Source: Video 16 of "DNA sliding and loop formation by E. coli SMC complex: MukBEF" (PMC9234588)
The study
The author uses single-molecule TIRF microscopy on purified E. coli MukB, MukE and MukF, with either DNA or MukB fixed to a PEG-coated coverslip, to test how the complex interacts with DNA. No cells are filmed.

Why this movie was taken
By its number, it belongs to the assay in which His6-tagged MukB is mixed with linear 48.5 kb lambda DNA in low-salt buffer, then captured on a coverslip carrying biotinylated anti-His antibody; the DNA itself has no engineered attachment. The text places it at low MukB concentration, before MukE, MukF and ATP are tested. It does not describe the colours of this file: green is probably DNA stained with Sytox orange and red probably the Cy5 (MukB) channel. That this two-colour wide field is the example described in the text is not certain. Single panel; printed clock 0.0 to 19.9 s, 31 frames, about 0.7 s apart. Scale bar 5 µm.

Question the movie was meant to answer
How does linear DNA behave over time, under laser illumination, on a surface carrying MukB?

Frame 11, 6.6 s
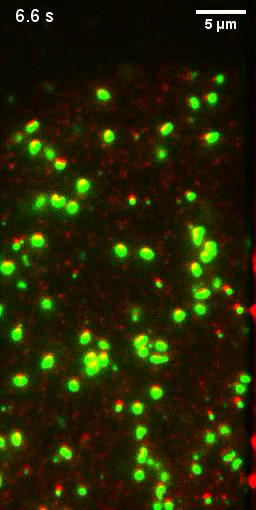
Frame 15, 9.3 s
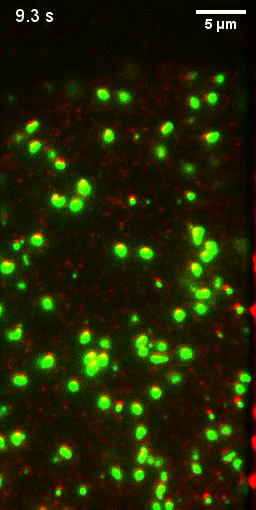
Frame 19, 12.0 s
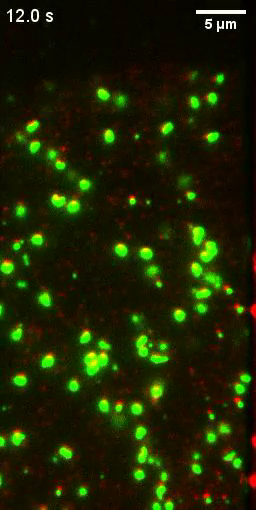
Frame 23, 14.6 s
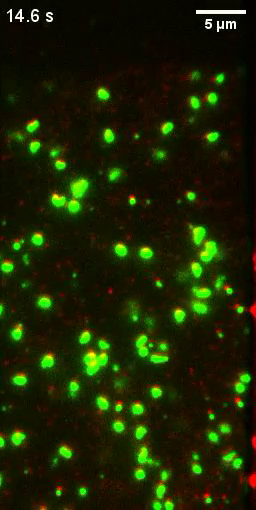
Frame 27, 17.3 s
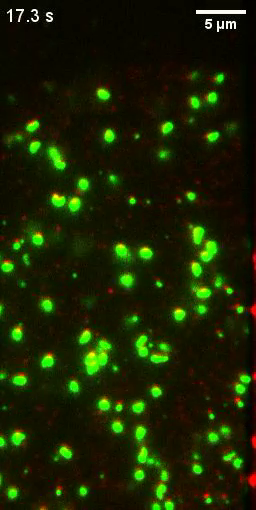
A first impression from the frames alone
A fixed spot with a repeatedly reaching DNA tail that ends as two spots. Diffuse DNA is seen beside this spot at 5.3 and 6.6 s, well before the late tail in the notes. It is then above it at 14.6 s, to its left at 15.3 s, a separate round body at 16.0 s, absent or merged at 16.6 s, a tail from 17.3 to 19.3 s pointing in different directions, and a second compact spot at 19.9 s. Repeated return to one point suggests a molecule held at one place whose loose segment explores outwards and partly leaves the illuminated layer. The final pair could be capture of the free segment at a second point, a step toward looping or bridging, or cutting, or a visitor.

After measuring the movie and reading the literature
DNA "tail" is mostly separate passing plasmids
A small fixed DNA spot seems to throw out a tail and end as a pair, but its brightest patches are no more frequent than the drifting DNA coils seen over empty parts of the same film, so passing neighbours probably explain them; the faint late tail stays unexplained.

Three tests cannot be run: signal conservation in raw unclipped frames, flow to show a connecting strand, and what follows the last frame. So capture, bridging and cutting stay untested, and the account below concerns one spot in one movie.

The first reader saw a fixed DNA spot with diffuse DNA returning to it, and read this as one held molecule whose loose part reaches out and may be caught at a second point.

The brief describes linear lambda DNA. The supplementary captions run two files ahead of the file names, and four opened neighbours fit. This file is circular 44 kb plasmid captured by MukB, and Fig 4A prints the same field with that label. An intact circle has no free end.

The spot and patches are real. The anchor is there from frame 1 and stays put. Patches appear at frames 9, 11 and 23-25; a fainter extension lies on the left in frames 27-31. At 16.6 s the round body has gone rather than merged.

The first reader's refuting test was a whole-coil jump in summed signal. It happens in 4 of 31 frames (9, 23, 24, 25), by 0.77-1.15 of a typical coil, without loss from the anchor. In two of these the light is shared between two patches. If held DNA caused bright patches, they should gather around fixed spots. They do not: 1.91 per 1,000 pixels around 63 spots against 1.85 around 200 empty places, and the focus has 2 frames with such a patch, matched or beaten by 106 of 200 empty places. Elsewhere whole coils land between frames; two of three checked stayed and one left. The free-plasmid film looks similar. Passing or touching-down neighbours are the best account of those four frames, at about 80% (inference).

Some measurements go the other way. Faint asymmetry is commoner at fixed spots than over empty ground (median 11 against 6 frames), and the focus has it in 23 of 31, more than any empty place. That suggests small movements of the held DNA, though bleed from bright anchors may add. At a 0.3-coil level the focus is on the busy side (7 frames; matched by 7 of 63 spots). Clipping and depth-dependent light weaken brightness comparisons.

Frames 27-31 are undecided. They add at most about half a coil, and a run as long is matched at 18% of other spots and 8% of empty places. Loose held DNA, as in the paper's tethered-lambda film, and a small neighbour fit about equally.

Captured plasmid, free plasmid and moving tethered DNA are all in the paper, and the SMC papers opened cover bridging and looping. The finding is ordinary.

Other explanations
A. One held molecule whose loose part explores (first reader): about 15% for frames 9 and 23-25, about 50% for 27-31. For: small asymmetry in 23 of 31 frames, enriched at fixed spots; mmc18's real tail looks like frames 27-30. Against: bright patches are not enriched near fixed spots; anchor not depleted; local sum CV 0.40 and max/median 2.53, against 0.19 and 1.38 in mmc18 (other movie, scaling and mask, clock overlap, so indicative only). The caption says circular DNA, so an end needs a break.
B. Capture at a second MukB point at frame 31: about 10%. The pair is in 1 of 31 frames, the last; no thread resolved; stability untestable.
C. Laser cutting: about 5%. No strand seen to part and no step loss at the anchor; not otherwise testable.
D. Noise, drift, repeated frames or compression: under 3%.
E. Overlap with a neighbouring fixed coil such as (179,316): under 5%; 44 px away and does not disappear.

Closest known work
Nearest is the source, PMC9234588 (opened): same field in Fig 4A; tethered lambda ends moving round MukB points in Fig 4D; free plasmid in Movie 13. Left as new: only the unremarked count of passing coils in this field, and an undecided five-frame tail at one spot.
PMC4725763 (opened, passages): B. subtilis SMC bends and bridges flow-stretched DNA, and DNA fluctuations near a tether are bounded and grow with distance from it; differs in biotin-tethered DNA and SMC from solution.
PMC8934648 (opened, passages): MukB alone condenses nicked plasmid and holds loops; differs in being a gel assay.
PMC13539107 and PMC12377632: title and opening only, not opened.

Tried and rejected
Repeated frames, drift, bleaching, clipping: do not create the patches. Anchor-versus-surround anticorrelation expected for one shared molecule: r = +0.19, no support, weak test because DNA leaves the lit layer. Run-length at threshold 40: focus longest run 5, matched by 18% of 65 spots and 8% of 300 empty places. Low-threshold occupancy went against a pure-visitor reading and is kept as evidence of small held-DNA movement. Red signal under the second body: bleached and contaminated, unusable. Immobile-spot detection in mmc15: 57 candidates, looked dominated by noise, not used. Tail length in mmc18: disturbed by burnt-in clock, not used. Tests that cannot be run: conserved signal in raw unclipped frames, flow to see a connecting strand, frames after 19.9 s.

